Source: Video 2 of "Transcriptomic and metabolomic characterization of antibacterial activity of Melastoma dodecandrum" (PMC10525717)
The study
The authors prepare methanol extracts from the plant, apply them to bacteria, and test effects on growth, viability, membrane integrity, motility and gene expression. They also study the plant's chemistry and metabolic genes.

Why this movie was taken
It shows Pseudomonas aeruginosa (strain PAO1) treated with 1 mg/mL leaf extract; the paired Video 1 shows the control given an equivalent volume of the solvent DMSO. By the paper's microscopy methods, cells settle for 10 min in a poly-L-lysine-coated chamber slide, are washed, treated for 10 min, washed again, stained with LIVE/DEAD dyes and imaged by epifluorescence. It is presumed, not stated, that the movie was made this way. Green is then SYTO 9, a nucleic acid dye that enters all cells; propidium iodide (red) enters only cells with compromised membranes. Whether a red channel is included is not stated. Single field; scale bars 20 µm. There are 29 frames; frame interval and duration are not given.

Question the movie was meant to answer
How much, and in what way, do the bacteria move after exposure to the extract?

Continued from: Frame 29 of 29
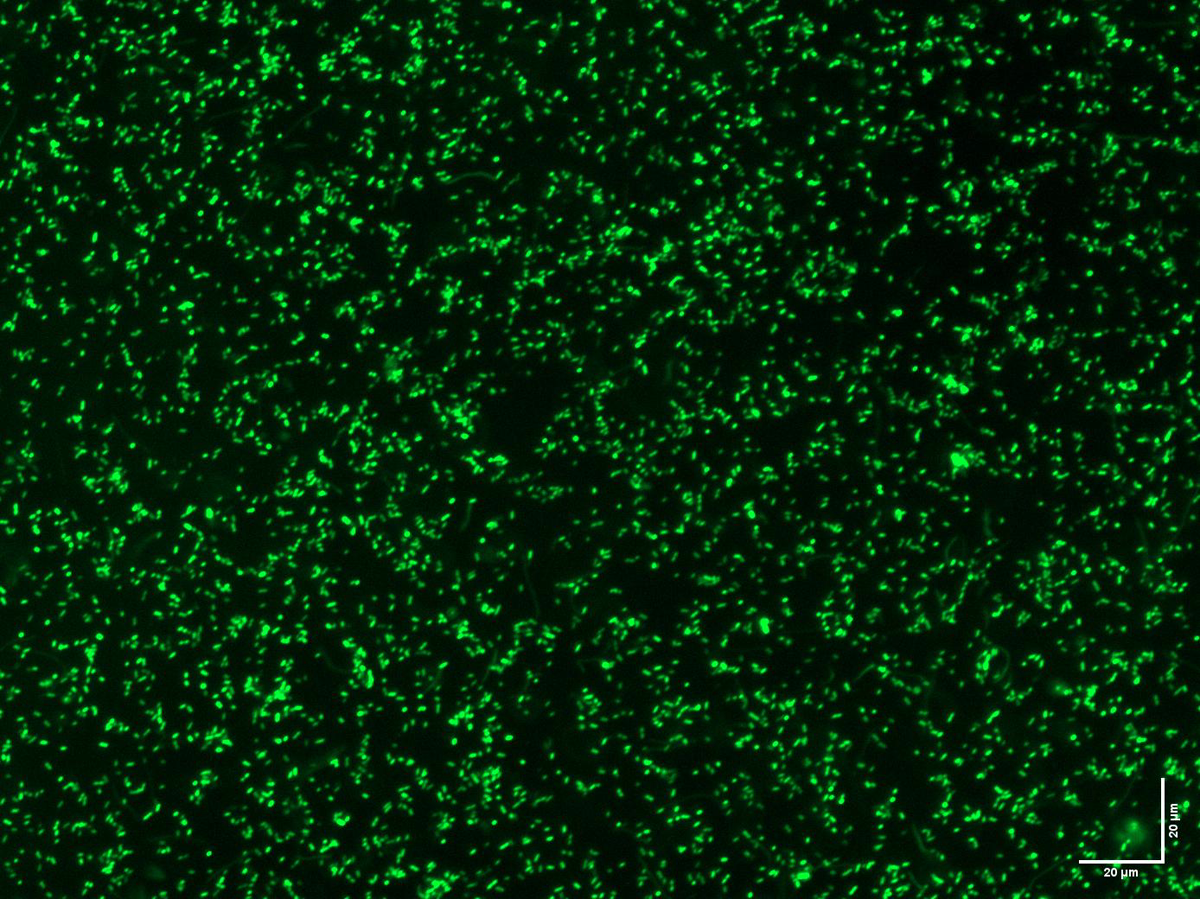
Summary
*P. aeruginosa* swims by rotating a polar flagellum, powered by ion flow across the inner membrane, so swimming reports an energised cell with a working motor. After extract treatment the population behaved as two groups from frame 1 to frame 29. Most cells, about 3,700 sharply resolved rods, kept their positions and neighbours. About 95% of isolated rods were still in place at the end, and those followed throughout typically moved less than 0.2 µm, so twitching was at most rare. A minority, about 40-100 detectable paths per frame, appeared as faint curved streaks several cell lengths long, replaced in every frame and pointing in varied directions. This fits cells swimming near a surface and blurring along their paths during the exposure. Their supply did not decline by frame 29.

A few suspended aggregates moved separately. One touched the layer in frame 4, apparently left a small group of cells there, drifted on out of focus and returned beside an attached cluster near the right edge in frames 21-25. A second also left focus and came back before departing, and a third tightened to a spot by frame 27, probably settling. They drifted together early but parted after frame 17, so uniform flow does not explain everything. Elapsed time is unknown.

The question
Some cells still swim along curved paths after treatment (clear in frames 9, 21 and 29), so the extract did not stop all motility. It was nevertheless accompanied by far less swimming than in the DMSO control movie. There, swimming paths cover the field, with about 360-450 detected per frame, roughly four to nine times as many as here depending on how faint a path is counted. About one in six of the isolated sharp spots in a control frame have gone by the next, against about 1% here. Conversely, about 2,500 spots in the treated field stay put through nearly all frames, compared with about 800 in the control. The control counts are approximate, because crowded paths merge and glare hides cells.

This strongly suggests that the extract shifts cells from swimming to a stationary, attached state, but each condition is a single field, and matching of cell density and camera settings is not stated. Speed is unavailable because frame interval and exposure are not given. The fixed cells remain ambiguous, since motor failure, death or stronger adhesion would look alike. Presumed poly-L-lysine adhesion alone is an unlikely explanation if both samples were prepared in the same way, because the control keeps many swimmers.

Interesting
1. Motile cells persist among fixed neighbours, while the control is dominated by swimmers. The extract could stop most motors, or make cells stick so that motors cannot move them; the survivors could be less sensitive or simply unattached. I am confident of the difference between the movies, but not of the cause. Tracking both groups on coated and uncoated glass, with a membrane-potential dye and tethered-cell rotation, would help separate these.

2. Some swimmers' paths bend sharply (upper centre, frame 17) or curve tightly around an attached cluster (lower right, frame 29). In other work swimming PAO1 mostly reverses by about 166° or pauses with little change of course (PMC4817248), so an intermediate bend is not readily explained by either. The tight curve could be hydrodynamic guidance by the cluster. Confidence is low, because overlapping paths could mimic a bend. High-speed imaging with labelled flagella would test it.

3. Suspended aggregates approach the layer, may shed cells onto it, and leave again. They do not look like a product of the extract: the DMSO control contains much larger diffuse bright masses, tens of micrometres across, that are absent here. The extract may disperse or deposit such aggregates, or washing and focus may differ. I am moderately sure that the small bodies are suspended cell clumps. Counting aggregates in many treated and control fields, and tracking them in three dimensions beside inert beads and a flagellum-deficient mutant, would test this.

